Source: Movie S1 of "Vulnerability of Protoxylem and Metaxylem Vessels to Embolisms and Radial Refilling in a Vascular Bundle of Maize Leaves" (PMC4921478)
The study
The authors cut leaf tips from wild-type maize (Zea mays), let the xylem vessels drain by exposing the cut end to air for 5 min, then put the cut end back in water for 5 min. They repeat this cycle several times and film the vessels by synchrotron X-ray micro-imaging.

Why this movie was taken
It shows one vascular bundle during the rehydration phase of the 4th cycle, about 2-3 mm above the cut end. In maize a bundle has a narrower protoxylem vessel between two wider metaxylem vessels; metaxylem vessels are crossed at intervals by perforation plates. Here the left metaxylem vessel is about 29 µm wide and the protoxylem vessel about 19 µm. There is no dye or fluorescent marker: the grey image is X-ray phase contrast, a projection through the leaf. Single panel; images taken at 5 per second, shown at real speed (× 1.0); printed clock 0 to 13.8 s; scale bar 50 µm. The paper's text does not explain the black arrowhead.

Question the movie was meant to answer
When water is supplied again to air-filled vessels, where and when does water appear in each vessel of the bundle, and how does it move?

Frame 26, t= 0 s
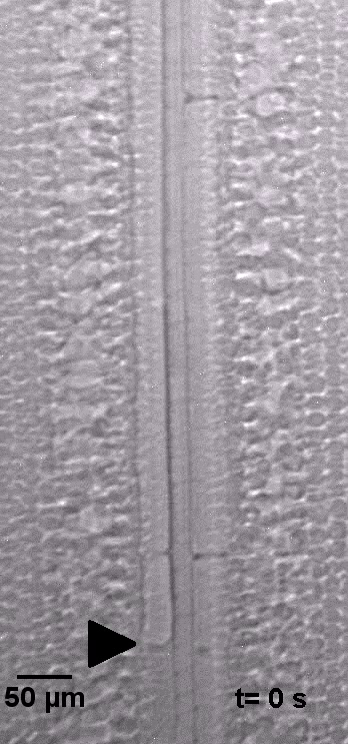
Xylem vessels are dead, hollow tubes with lignified walls that carry water up the leaf under tension. In this maize bundle a narrow protoxylem vessel runs between two wider metaxylem vessels, flanked by mesophyll, where cell walls and air spaces scatter X-rays into a coarse texture. Metaxylem vessels are chains of elements joined at perforation plates. The right vessel shows two plates about 420 µm apart, and the left has a fainter one near its lower end. Air breaks the water column, so the experiment asks whether resupplied water rises as a front from the cut end, seeps in through the walls from neighbouring tissue or vessels, or does both.

The left metaxylem already holds some water: a rounded air-water meniscus sits at the arrowhead, with gas above and water below, though one frame cannot say whether it is rising or was left by drainage. The gas column bulges toward the water, so the liquid is wetting the wall, and capillarity should pull it onward. The cut end is presumably below. The front lies roughly 80 µm short of the left vessel's perforation plate, which may be its first obstacle. The protoxylem and right metaxylem show no clear meniscus, so their contents cannot be settled from this single frame, although the right vessel's distinct plates and pale lumen suggest gas.

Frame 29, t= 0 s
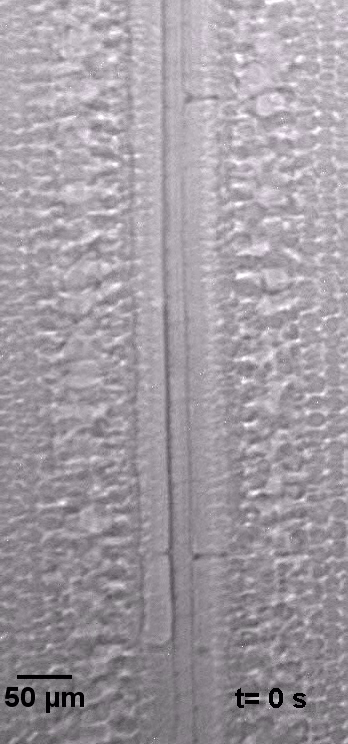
The left metaxylem's air-water meniscus has not moved. It is still rounded and still about 80 µm short of the perforation plate, with gas above. The clock also still reads 0 s, so this is probably the opening image held for the arrowhead, and the lack of movement does not show that the front is stalled.

The meniscus is nevertheless sharp in a movie taken at 5 images per second, so it was barely moving when imaged. A wettable, open tube 29 µm wide, fed through 2-3 mm of water, could in principle fill at centimetres per second. Something therefore probably holds the water back, such as trapped gas above, a resistance between here and the cut end, or a slow supply through the walls.

The protoxylem and right metaxylem show no new interface.

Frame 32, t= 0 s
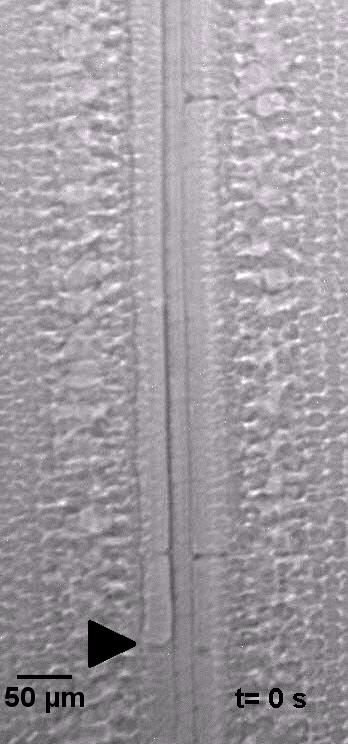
The bundle has not visibly changed. The left metaxylem still holds gas down to the same rounded meniscus, short of its perforation plate, and the protoxylem and right metaxylem show no new interface. Even the fine texture of the mesophyll repeats and the clock stays at 0 s, so this still looks like the held opening image. It gives no evidence of a stalled front or of the vessel's filling speed.

The arrowhead's return at the meniscus suggests the authors want this interface followed, though not which way it will move. If the wall is fully wettable, capillarity in a 29 µm vessel would pull with only about 10 kPa. If the gas above were sealed in, that pull would compress it by roughly a tenth before balancing, so continued filling would need gas to escape or dissolve, or extra pressure.

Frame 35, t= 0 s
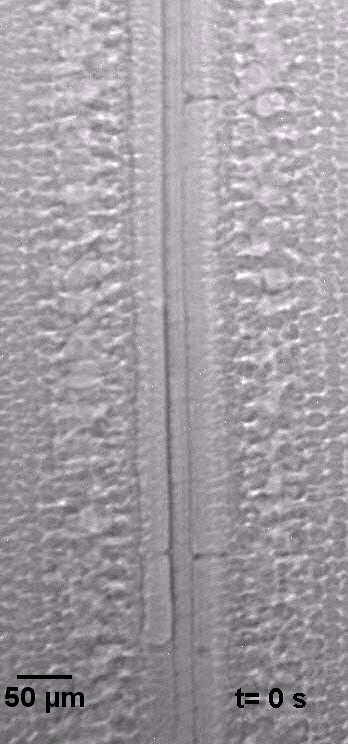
The bundle shows no refilling or draining over this interval. The left metaxylem's gas column still ends in the same rounded meniscus, about 80 µm below the perforation plate, and neither the protoxylem nor the right metaxylem gains an interface. The clock still reads 0 s, so this remains evidence about the starting state, not about how fast water moves.

That state does help identify the contents. The left metaxylem's wall on the protoxylem side is strongly outlined beside the gas and much fainter below the meniscus, as expected where water replaces gas and reduces the density step at the wall. A faint transverse band also crosses this vessel just below the meniscus. It may be a diffraction fringe of the interface, or possibly the rim of another perforation plate. If it is a rim, it could have pinned the meniscus there, but only movement of the interface could separate these readings.

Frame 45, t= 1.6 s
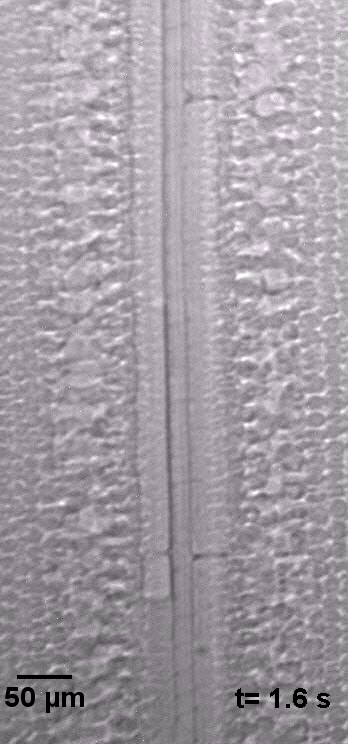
The left metaxylem is now refilling from the cut-end side: its meniscus climbs about 40 µm in 1.6 s, halving its distance to the perforation plate, and water replaces gas behind it. The gas-side wall outline fades as the front passes. The mean speed, roughly 25 µm/s (about 17 pL/s), is thousands of times below what capillarity should drive in an open, wettable tube, so supply or gas escape probably limits the rise.

The rise is also uneven: about 15 µm in the first 0.2 s, then near 15 µm/s for a little over a second, then faster again. Patchy wall wetting or thickenings that briefly pin the contact line could explain this, as could fluctuating supply.

No droplets appear on the wall above the front, though seepage into the water below it could also push it up. The protoxylem and right metaxylem show no moving interface. The faint transverse band did not persist once the meniscus left, so my perforation-plate reading was probably wrong.

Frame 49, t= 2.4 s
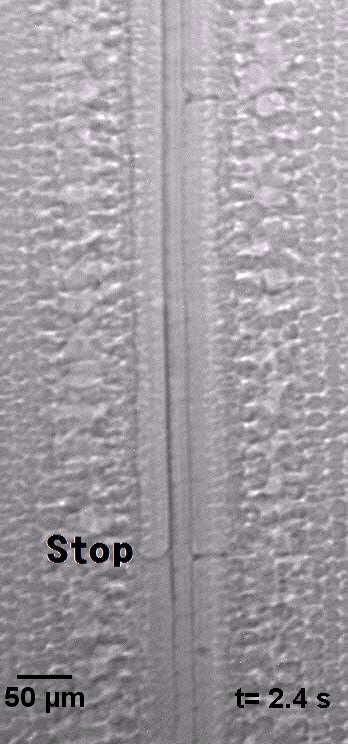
The left metaxylem has refilled as far as its perforation plate. The meniscus climbed the remaining 40 µm in 0.8 s, about twice its earlier mean speed, and the curved gas-water boundary now sits at the plate with gas still above.

The advance was stick-slip. The front jumped nearly 20 µm in 0.2 s, almost paused about 20 µm short of the plate for 0.4 s, then jumped again to reach it. Jumps near 90 µm/s (about 60 pL/s) show that supply and gas displacement can, at least briefly, outpace the average. Local pinning on wall sculpture or poorly wetting patches therefore probably sets much of the pace, which weakens my emphasis on limited supply.

The authors' "Stop" label marks an arrest here, though one image at the plate cannot show its duration. The plate's rim could pin the contact line where the lumen narrows and reopens. The protoxylem and right metaxylem show no moving interface, and no droplets appear above the front.

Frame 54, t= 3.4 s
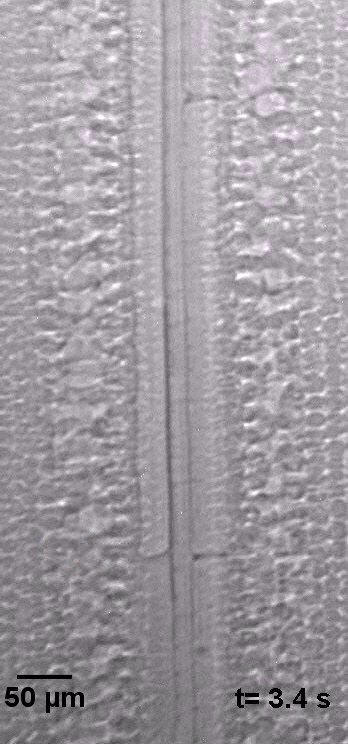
Refilling of the left metaxylem has stalled at its perforation plate. Its meniscus holds the same place for the full second, shifting no more than about 2 µm, whereas its earlier average pace would have carried it roughly 30 µm. Net inflow below it has therefore fallen from around 20 pL/s to near zero. This confirms an arrest, longer than the 0.4 s pause on the way up.

Stopping exactly at the plate favours local pinning of the contact line, probably at the rim where the lumen reopens, over a chance loss of supply. Back-pressure from trapped gas would not by itself select this spot, though it could contribute. The gas still bulges toward the water, so water pressure at the interface remains below gas pressure. If the rim is the barrier, water pressure may have to build and flatten the meniscus before it crosses.

Meanwhile the first sign of water may be reaching the protoxylem. From about 3.2 s a thin strip some 30 µm tall darkens along its wall facing the right metaxylem, level with the stalled front and just above the right vessel's plate. It is faint, but no such change appears farther along the same wall. A film of water seeping in through that wall would fit. No meniscus spans the protoxylem yet, and no droplets appear in the left vessel's gas.

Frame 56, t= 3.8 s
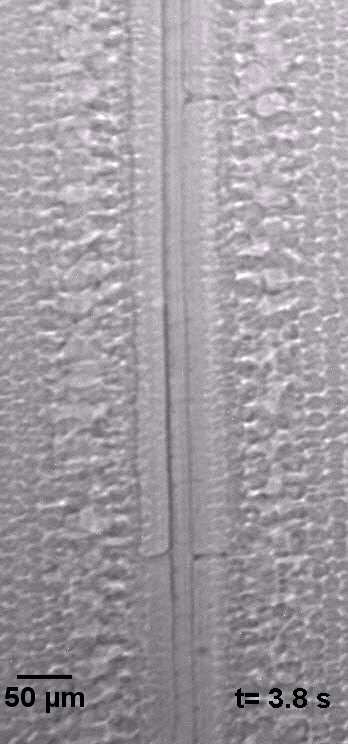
The left metaxylem remains stalled at its perforation plate, with no net refilling over this 0.4 s. Its meniscus keeps both position and shape, which extends the arrest to about 1.4 s. Across that whole period a shift of no more than about 2 µm allows only around 1 pL/s of net inflow, compared with roughly 20 pL/s on the way up.

The gas boundary is still bowed toward the water and has not visibly flattened, so nothing in its shape yet supports my suggestion that water pressure is building behind the plate. A small rise would be hard to resolve, however. A supply that fell off would look identical until the front moves.

The protoxylem is the place that changes. The dark strip on its wall toward the right metaxylem stays where it first appeared, about 30 µm tall and just above the right vessel's plate, and is darker by 3.8 s. Persistence and darkening in one spot suit a wall film that is thickening as water seeps in, rather than noise or a front rising from below. The film does not show where its water comes from: pits, cell walls and neighbouring xylem parenchyma are all possible. No meniscus crosses the lumen yet, and no droplets appear in the left vessel's gas above its plate.

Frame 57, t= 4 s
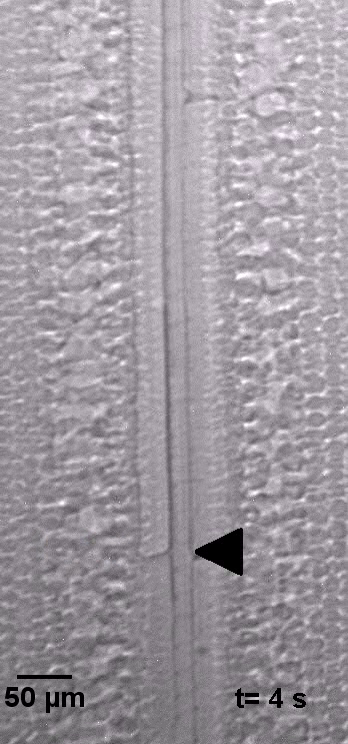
Water is gathering on one wall of the protoxylem while the left metaxylem is still held at its perforation plate. The dark strip on the protoxylem wall facing the right metaxylem deepens and broadens into the lumen within this 0.2 s, as a thickening film would. The authors' arrowhead now points to this same spot, level with the stalled front. No meniscus spans the protoxylem yet and its lumen is unchanged above and below the strip, so this water did not arrive as a front climbing the vessel. Entry through the wall at this level is the likeliest reading, although an invisibly thin film creeping along the wall could also have fed it.

The left meniscus keeps the same place and the same bulge toward the water, extending the arrest to about 1.6 s and adding nothing that separates rim pinning from lost supply.

The neighbour on the film's side is not an obvious source. The right metaxylem's lumen is about as pale, against the mesophyll around it, as the left vessel's gas, which fits my first guess that it holds gas. The arrowhead covers most of its plate, so an event there could be missed.

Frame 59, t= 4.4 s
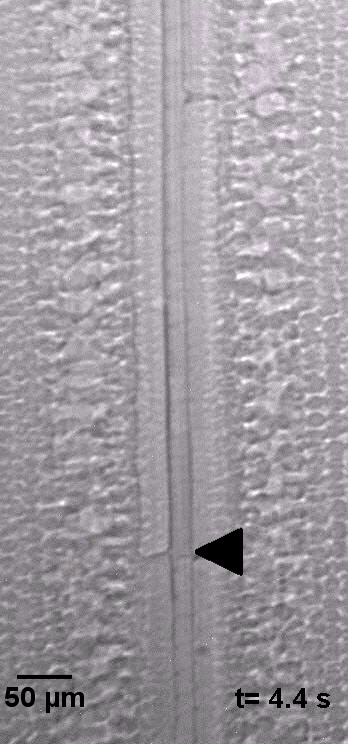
The protoxylem suddenly gains a water column. Between 4.0 and 4.2 s the wall film gives way to water spanning the lumen over about 95-100 µm, with its lower end level with the left vessel's stalled front and gas still below it. By 4.4 s the column is about 115 µm long: its upper end has climbed some 15 µm while its lower end, the faint cross-line beside the arrowhead, has slipped down only a few micrometres. The lumen in this stretch darkens, as it does where water replaces gas in the left metaxylem.

A film that thickens until it bridges a narrow tube and snaps into a plug would produce this abrupt change, and the strip on the wall beforehand supports it. The column holds about 27 pL at 4.2 s, more than that short strip could plausibly have contained, so water probably also rushed in through the wall or was drawn from thin films spread along it. The lack of any front approaching from below argues against ordinary axial filling.

The left metaxylem is still arrested at its perforation plate, taking the hold to about 2 s, so the protoxylem fills here while axial filling next door is blocked. I see no moving front in the right metaxylem.

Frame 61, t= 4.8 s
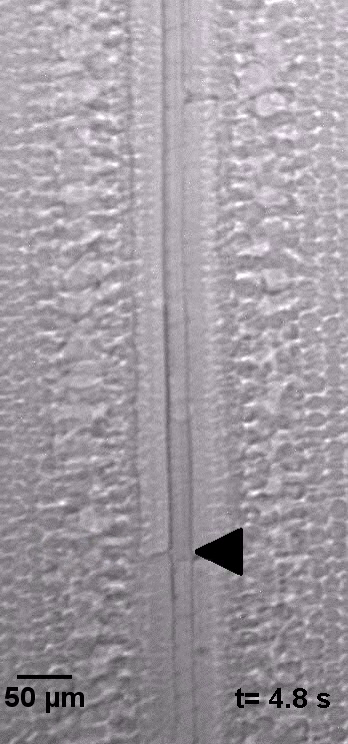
The protoxylem's water column keeps growing while the left metaxylem is still held at its perforation plate, now for about 2.4 s. The column's upper end climbs about 12 µm in 0.4 s and its lower end moves down about 3-4 µm, so it lengthens to roughly 130 µm. Because both ends move outward, water must be added between them at about 10 pL/s; a plug pushed along by gas would have moved both ends the same way. The upper end has sharpened into a clear interface, slower than in its first moments.

With gas beyond both ends, the likeliest route is still sideways, through walls or pits, near the spot where the wall film appeared. Thin films feeding the column from below are not excluded.

The walls beside the column look more sharply outlined than beside gas-filled protoxylem. That does not count against water, because the darker liquid and its bright phase fringes outline the column on both sides. The right metaxylem shows no moving interface.

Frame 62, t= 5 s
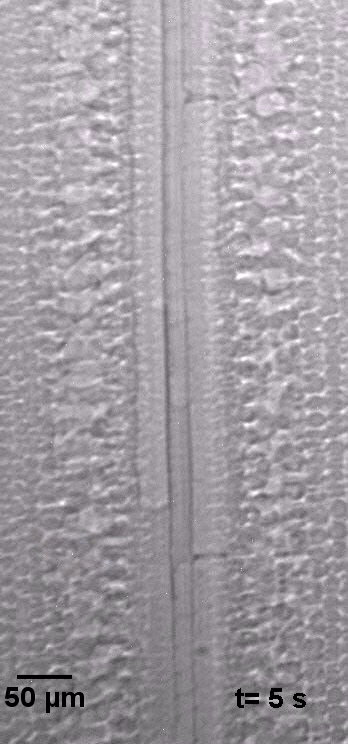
The left metaxylem has broken through its perforation plate. After about 2.4 s of arrest, its meniscus climbs roughly 40 µm in 0.2 s, about 200 µm/s (some 140 pL/s), its fastest advance so far. Water replaces the gas above the plate, fading the wall outline behind the front. This burst favours a contact line pinned at the plate rim and then released, probably as water pressure built up, although a sudden recovery of supply is not excluded. In a model channel, a meniscus stopped at a mesh behaves this way: pressure rises to a threshold and then drives a brief acceleration (PMC6331423).

The protoxylem column surges in the same step: its upper end rises about 13 µm while its lower end moves down only about 2 µm, so it reaches about 145 µm. Its lower end is now a clear meniscus, a rounded, paler gas column bulging upward into the darker water. The protoxylem therefore began to fill before the left vessel was released, so that burst did not cause its filling, though pressure built up during the arrest could have helped drive water sideways. The right metaxylem's uncovered plate lies almost level with the column's lower end, but that vessel shows no moving front.

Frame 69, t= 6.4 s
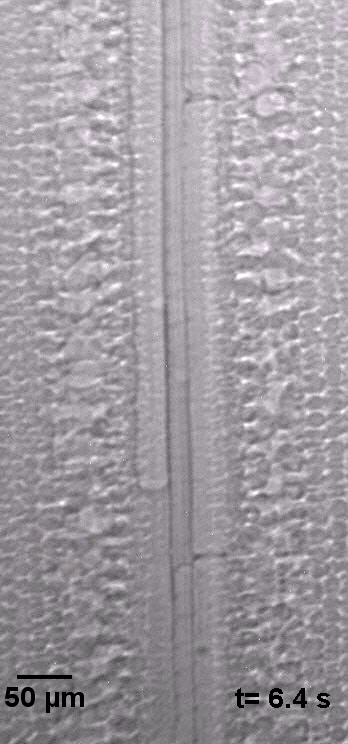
Both vessels are now refilling together, but in different ways. Beyond its perforation plate, the left metaxylem slows sharply: its meniscus climbs about 17 µm in 1.4 s, roughly 12 µm/s (8 pL/s), fastest at the start. The 200 µm/s burst was therefore brief, as expected if pressure stored behind the plate was released and slower supply then took over. The meniscus is again clearly rounded, with gas bulging toward the water.

In the protoxylem, the dark stretch behaves as a growing water column. Its upper end rises steadily by about 23 µm, while its lower end, now a clear dome, moves down only about 2 µm. Lengthening by some 25 µm means a net gain of about 5 pL/s. A plug merely pushed upward would not lengthen, so water is probably entering through walls or pits, although wall films from below could contribute. The lower end may be pinned near the level of the right vessel's plate. That vessel shows no moving front, so the source remains unidentified.

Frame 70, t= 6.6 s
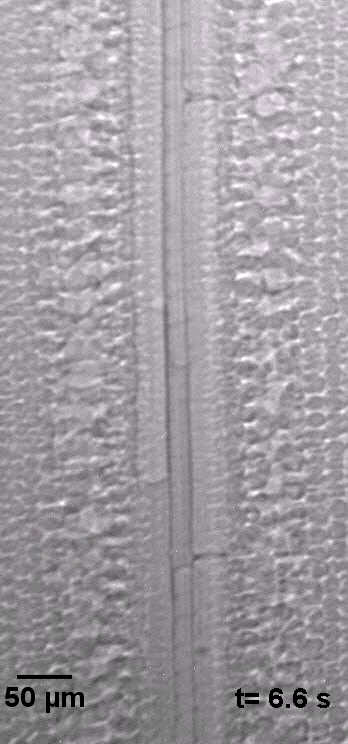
Refilling speeds up in both vessels at once. In the protoxylem, the upper end of the water column jumps about 15 µm in 0.2 s, roughly 75 µm/s against a mean near 16 µm/s over the previous interval. Its lower end shifts by no more than about 2 µm, so the column is lengthening rather than sliding upward, with a net gain of around 20 pL/s. My description of its upward growth as steady now looks wrong: this front also surges.

The left metaxylem's meniscus rises about 6 µm, roughly 30 µm/s and also near 20 pL/s. It is shallower and tilted, with its edge higher on the protoxylem side, so water probably wets that wall more readily or the opposite edge is briefly held.

The joint acceleration could reflect a shared supply or pressure change, but two local slips could coincide in a single step. The flatter meniscus would suit rising water pressure, though a moving contact line also changes its shape. The right metaxylem shows no moving front.

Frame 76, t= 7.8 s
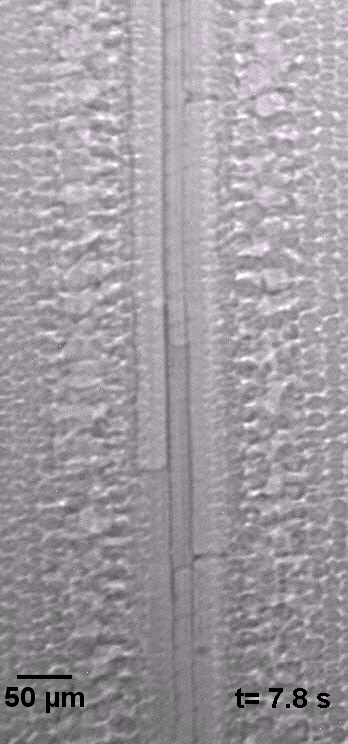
Both vessels keep refilling after the surge, but their fronts no longer keep pace. The protoxylem's upper front slows progressively, from about 30 µm/s in the first 0.2 s to roughly 5-7 µm/s by 7.8 s, climbing about 17-19 µm in all. The left metaxylem's meniscus rises about 11 µm, near 9 µm/s (6 pL/s), without a comparable slowdown. This weakens the idea of a shared pressure pulse: the protoxylem's burst looks more like a local slip that then relaxed.

The protoxylem water column is now about 200 µm long. Its lower end has hardly moved, so nearly all the growth, averaging 4-5 pL/s, appears at the top. Gas bulges into the water at both ends, so the wetted walls hold this water below gas pressure. That suction, at most about 15 kPa in a 19 µm tube, could draw water through pits or walls from wetter neighbours. The left metaxylem's water now lies beside the lower part of the column and could be one, as could the xylem parenchyma. The right metaxylem is a less obvious source, because its pale lumen looks gas-filled and it shows no moving front.

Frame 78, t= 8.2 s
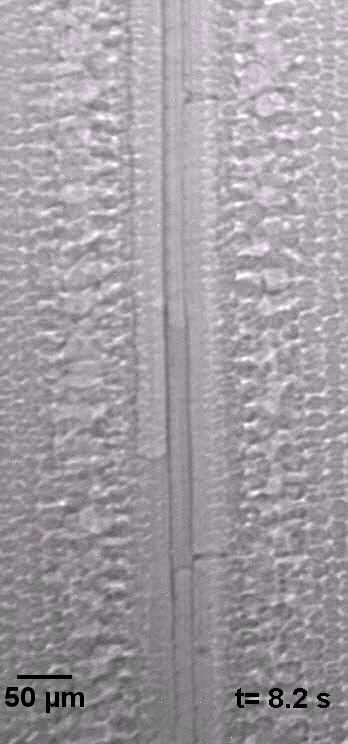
Refilling surges in both vessels together again. In the first 0.2 s the fronts only creep, by about 2-3 µm each. In the next 0.2 s the protoxylem's upper front jumps about 13 µm and the left metaxylem's meniscus about 7 µm, each equivalent to near 20 pL/s. The protoxylem's lower meniscus stays put, so its water column lengthens to about 220 µm by net gain, again at the top.

I was too quick to call the last protoxylem burst a local slip. Both fronts also advanced abruptly at 4.8-5.0 and 6.4-6.6 s, making three joint surges 1.6 s apart, which independent slips would hardly produce. Pulses of pressure or supply shared across the bundle could explain them, but so could a recurring gap in image acquisition, which would make steady filling look jerky and inflate my burst speeds, including the apparent breakthrough at the plate. The right metaxylem shows no moving front.

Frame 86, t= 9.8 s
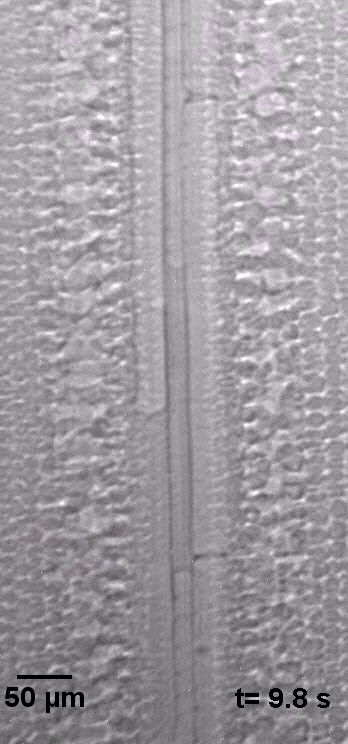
Refilling continues in both vessels, with another joint surge at each end of the interval. The left metaxylem's meniscus climbs about 40 µm and the protoxylem's upper front about 55 µm. In the first 0.2 s each front jumps 16-17 µm. Both then slow, the left vessel unevenly, before jumping again in the last 0.2 s, by about 6 and 16 µm.

The closing surge again keeps the 1.6 s rhythm, which strengthens the suspicion of an acquisition gap. The opening surge falls outside that rhythm, so a regular gap alone cannot explain everything, and shared supply pulses remain possible. The left meniscus is tilted again, higher beside the protoxylem, probably because that wall wets more readily or the far edge catches.

The protoxylem's lower meniscus still holds, so its water column reaches about 280 µm by net gain, near 10 pL/s, roughly twice its earlier average. Water entering through walls along a lengthening wetted stretch could do this, but missing time could exaggerate it. The right metaxylem shows no moving front.

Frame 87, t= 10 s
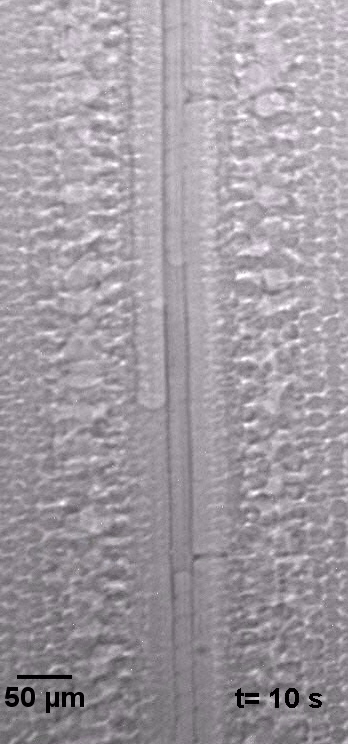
Refilling drops back to a creep in both vessels right after the surge. The left metaxylem's meniscus rises only about 3-5 µm in 0.2 s, and the protoxylem's upper front about 2 µm, against 6 and 16 µm in the step before. The protoxylem's lower meniscus stays where it was, apart from a shift too small to trust.

The left meniscus has also changed shape, from tilted and shallow to an even, rounded dome of gas bulging into the water. Its lagging edge, on the side away from the protoxylem, has probably slipped free and caught up, so part of this rise may be capillary relaxation. That favours a briefly caught edge over a lasting difference in wall wetting.

The immediate return to slow filling suits a missed stretch of time at 9.8 s, but a short supply pulse would also fit. The right metaxylem shows no moving front, so the source of the protoxylem's water remains unidentified.

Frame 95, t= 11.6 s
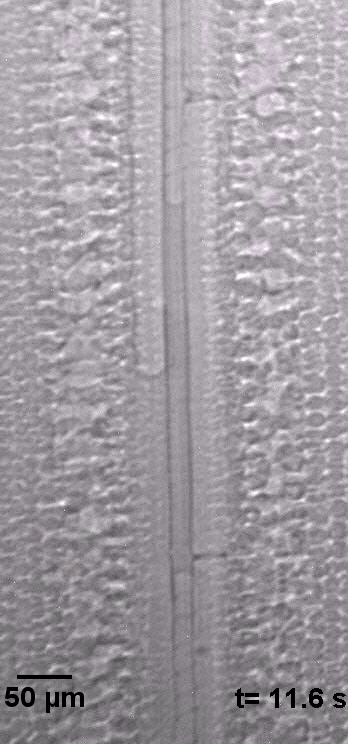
Both vessels keep refilling, and the protoxylem now pulls ahead. Its upper front climbs about 56 µm and the left metaxylem's meniscus about 30 µm, net gains near 10 and 12 pL/s. Until 11 s each creeps only about 10 µm. Both then advance about 9 µm by 11.4 s, on the 1.6 s rhythm. In the last 0.2 s, outside that rhythm, the protoxylem front leaps about 35 µm while the left meniscus rises about 10 µm.

That mismatch matters: missing time alone should stretch both fronts in proportion to their similar recent speeds, so the protoxylem probably also had its own slip or a local burst of inflow.

The protoxylem's lower boundary holds position, though its dome looks fainter, so the water column reaches about 340 µm. Its mean gain has not risen with length, which does not support my idea that a longer wetted stretch speeds entry. The right metaxylem shows no moving front.

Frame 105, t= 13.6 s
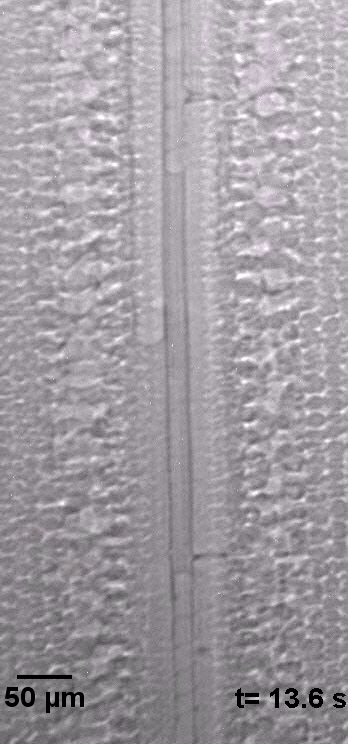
The left metaxylem and protoxylem go on refilling, but the protoxylem no longer pulls ahead. Each front climbs about 29 µm in 2 s, a net gain near 10 pL/s in the wider metaxylem and only about 4 pL/s in the protoxylem, less than half its previous rate. After its leap, the protoxylem front barely moves until 12 s, so that leap was probably a local slip or a short-lived inflow.

Both fronts jump about 5-7 µm at 12.0-12.2 s, outside the 1.6 s rhythm. Between 12.6 and 13 s, when the next rhythmic surge is due, the protoxylem rises about 10 µm but the left meniscus only about 5 µm, no faster than just before. A simple acquisition gap therefore explains this surge poorly.

The protoxylem's lower dome still holds, so its water column reaches about 365 µm, with gas at both ends. Slower gain in a longer column again argues against wetted length setting entry. Sideways entry remains likely, its source unknown: the right metaxylem shows no moving front.

